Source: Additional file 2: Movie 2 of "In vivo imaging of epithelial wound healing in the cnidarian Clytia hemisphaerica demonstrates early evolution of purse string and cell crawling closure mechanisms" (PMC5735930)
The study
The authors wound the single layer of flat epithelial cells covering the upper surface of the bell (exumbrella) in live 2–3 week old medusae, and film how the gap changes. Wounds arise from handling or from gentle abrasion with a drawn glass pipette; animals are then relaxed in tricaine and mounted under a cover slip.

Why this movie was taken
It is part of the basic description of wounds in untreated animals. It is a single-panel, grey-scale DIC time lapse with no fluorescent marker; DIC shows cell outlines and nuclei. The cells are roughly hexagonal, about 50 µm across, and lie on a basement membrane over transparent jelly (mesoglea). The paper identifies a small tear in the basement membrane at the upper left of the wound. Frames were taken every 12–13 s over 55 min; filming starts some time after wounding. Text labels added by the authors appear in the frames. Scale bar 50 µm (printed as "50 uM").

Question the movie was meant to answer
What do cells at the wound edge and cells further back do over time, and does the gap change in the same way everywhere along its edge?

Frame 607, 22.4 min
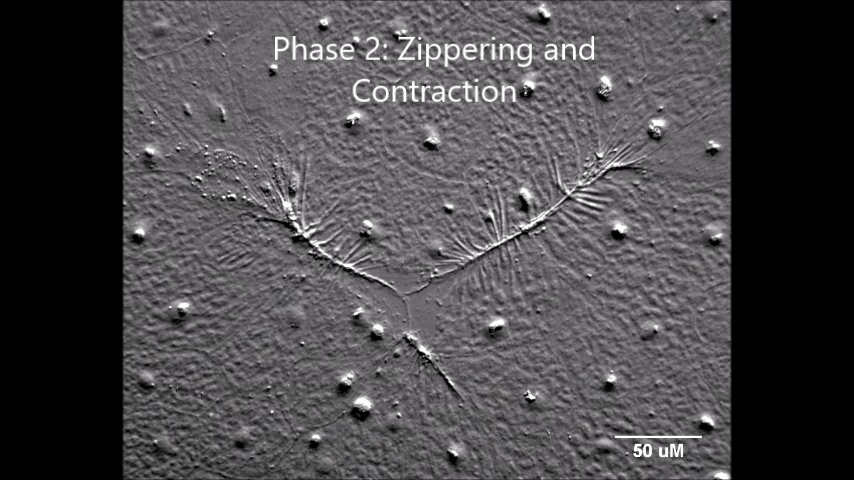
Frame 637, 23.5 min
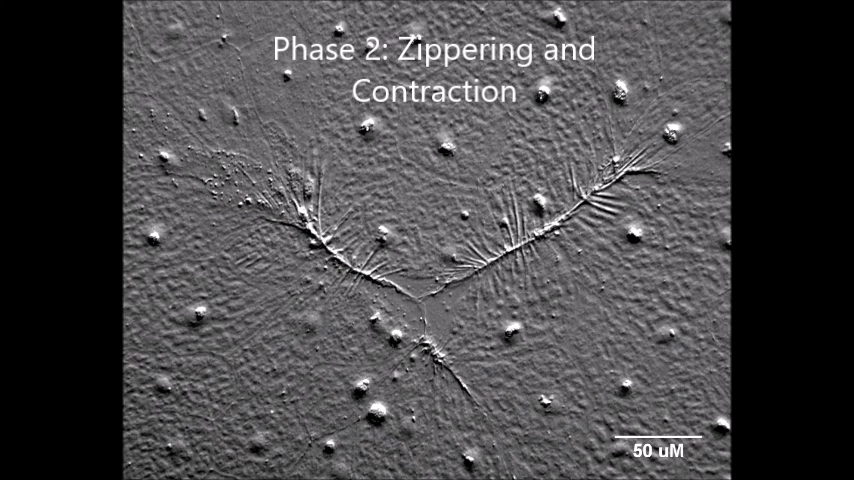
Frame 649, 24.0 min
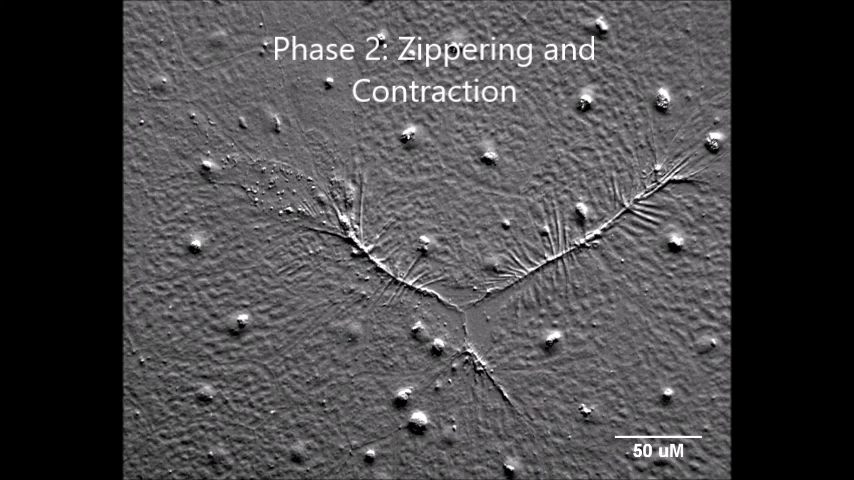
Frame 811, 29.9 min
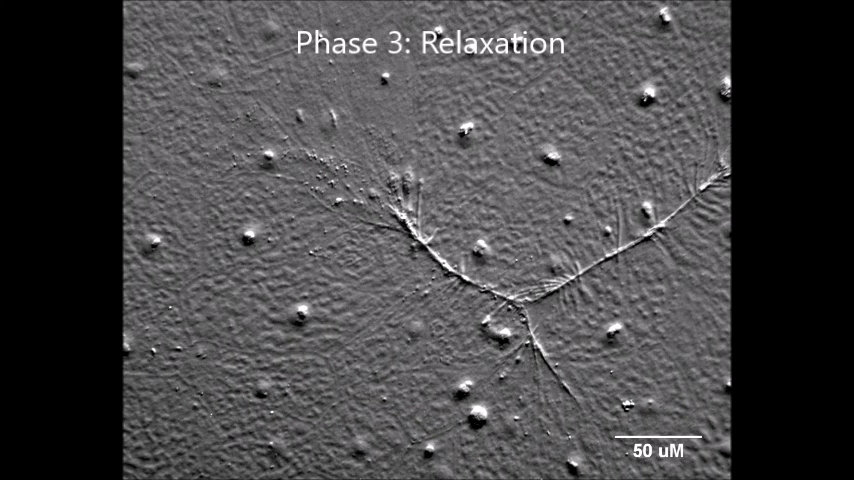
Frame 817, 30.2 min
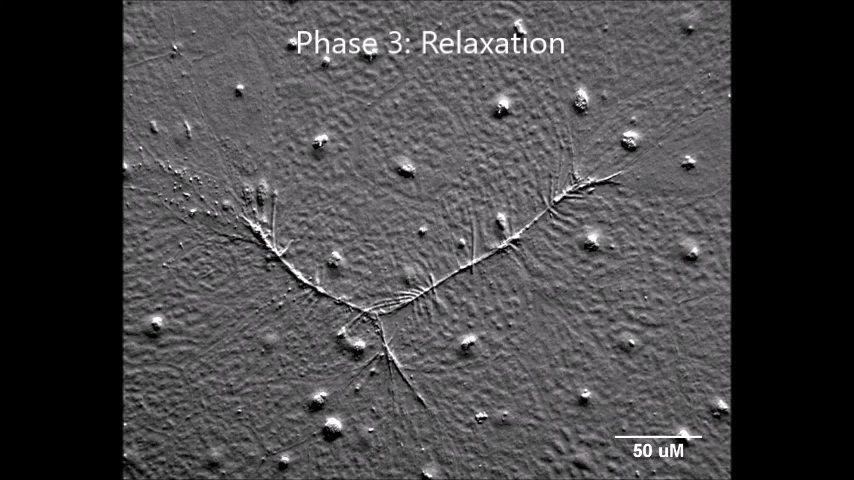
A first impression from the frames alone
The persistent fan lines may be cell boundaries gathered into a rosette, not leftover creases. Seen: comb folds elsewhere vanish, but the straight fan lines converge on one point from about 22 min to the end. The leftmost line passes between the same two nuclei at about 7, 22, 45 and 55 min. At 7 min it is recognisable as the boundary running from a wound-edge notch to a polygon corner behind it. Inference: at least that ray is an old cell-cell junction, and others may bound the wedge-shaped cells whose edge was lost. Healing would then leave a many-cell vertex, a lasting change of packing, rather than the unresolved tension the notes proposed. Established knowledge: margin contraction in other epithelia can gather cells into rosettes that resolve slowly.

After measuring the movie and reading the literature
Fan lines at healed wound are cell borders
In one jellyfish wound, at least one of the fine lines that remain fanning out from the healed seam, and probably two, are borders between cells that lined the gap, drawn close together as the wound edge shrank; the source paper already describes such leftover wedge-shaped cells.

The first reader proposed that the fine lines fanning from the lower end of the healed seam are cell borders gathered into a rosette, not leftover creases. The first part holds for one line and probably for a second. The lasting single point is not supported. The main biology is already in the source paper. Limits come first: there is no junction stain, it is one wound, distances were read by hand without blinding, and the line scorer called a blank position between two rays positive in 4 of 6 frames, so it cannot identify lines.

In the open wound, each border between two edge cells ends at a notch. One notch, marked by debris, carries a border that passes between two recognisable nuclei to a polygon corner. The left ray keeps this course in 9 of 9 frames between 22 and 31 min and in 12 of 12 from 33 to 55 min. It existed before contraction and remains when comb folds along the right arm have fallen to background. It is best read as an old cell border. The middle ray appears to come from a second notch between two lamellipodia, but between 20 and 33 min it lies among folds, so its identity is probable only.

As the gap closes, the edge between the two notches shortens: about 43 µm at 7 min, 24 at 17 and 11 at 22. Afterwards the feet are about 7 µm apart at 33 min, 2-6 µm in 6 of 6 frames at 35-48 min, and 8-10 µm in 5 of 5 frames at 50-55 min. A shared point is therefore possible at 37-39 min but not from 22 min to the end. The later re-opening may be real or may partly reflect refocusing and the grazing angle of the middle ray.

Other movies do not test persistence: 0 of 5 follow a wound through relaxation. One (MOESM12) shows edge borders drawn together. In MOESM11 borders cannot be told from folds. The blebbistatin movie lacks a tight fan, which agrees with contraction as the cause but is a different wound.

The paper outlines cells of this wound in Fig. 3g-l, attributes their change to contraction of the wound-side edge, says it persists, and notes that wedge or teardrop cells reveal the former wound. It uses 'rosette' for purse-string wounds. It does not outline this fan's cells or measure spacing. In Drosophila, marked junctions form rosettes during wound closure.

What is left is small: a possible partial reversal of the gathering, needing a junction marker and more wounds.

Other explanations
1. Leftover creases. For: several lines radiating here at 20-30 min are folds and later fade; Fig. 4 of the paper shows similar fans at another wound. Against: A predates contraction and outlasts the combs. About 5% for A, 20% for B; likely for the other early rays.
2. A lasting single many-cell point (first reader's fuller reading). For: feet only about 2-6 µm apart in 6 of 12 late frames, at 35-48 min; another cluster with an extra short border lies about 15 µm above. Against: feet 8-10 µm apart in 5 of 5 frames at 50-55 min. About 20% at 55 min; a transient shared point at 37-39 min about 50%.
3. Focus alone. For: late refocusing sharpens all borders. Against: A is visible at 22-31 min in 9 of 9 frames. About 2% for the lines existing; but about 30% that focus or the grazing angle explains the apparent re-opening.
4. Basement-membrane wrinkles below the cells. Against: A moves with the nuclei and ends at a cell corner. Under 3%.

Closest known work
Nearest: PMC5735930 (source, opened): same wound, persistent wedge cells, edge contraction; 'rosette' used for purse-string wounds. Left as new: only the origin of this unoutlined ray and the spacing over time.
PMC3994776 (opened, Drosophila embryo): E-cadherin-marked junctions shrink during wound closure, neighbouring ones sometimes to a single point as a multicellular rosette, with intercalation. Differs: there cell-cell junctions shrink; here the free wound edge does, with no marker.
PMC13329811 (opened, Clytia 2026): adherens-junction-linked actin cable and contraction in small wounds; no rosette or wedge passage in my keyword read.
PMC12731943 (opened, simulation): plastic cells form rosettes and stay elongated after closure.
PMC11500814 (opened, model): many-fold vertices can last 15-40 min in Drosophila and often restore the original junction; not a wound study.
PMC10620158 (opened, Clytia): nothing on rosettes found.

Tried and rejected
Backward tracking of nuclei failed before about frame 640, so early frames were aligned by eye. Tiles 703 and 808 in a check were mis-centred and discarded. The line scorer's between-ray control was positive in 4 of 6 frames, so scores are not used as evidence of which line is which. I withdrew my earlier claims that gathering is clear in MOESM11 (borders and folds not separable) and that spacing was 5 µm or less from 33 min. Five searches found no paper measuring foot spacing after Clytia wound closure; absence is not proven.

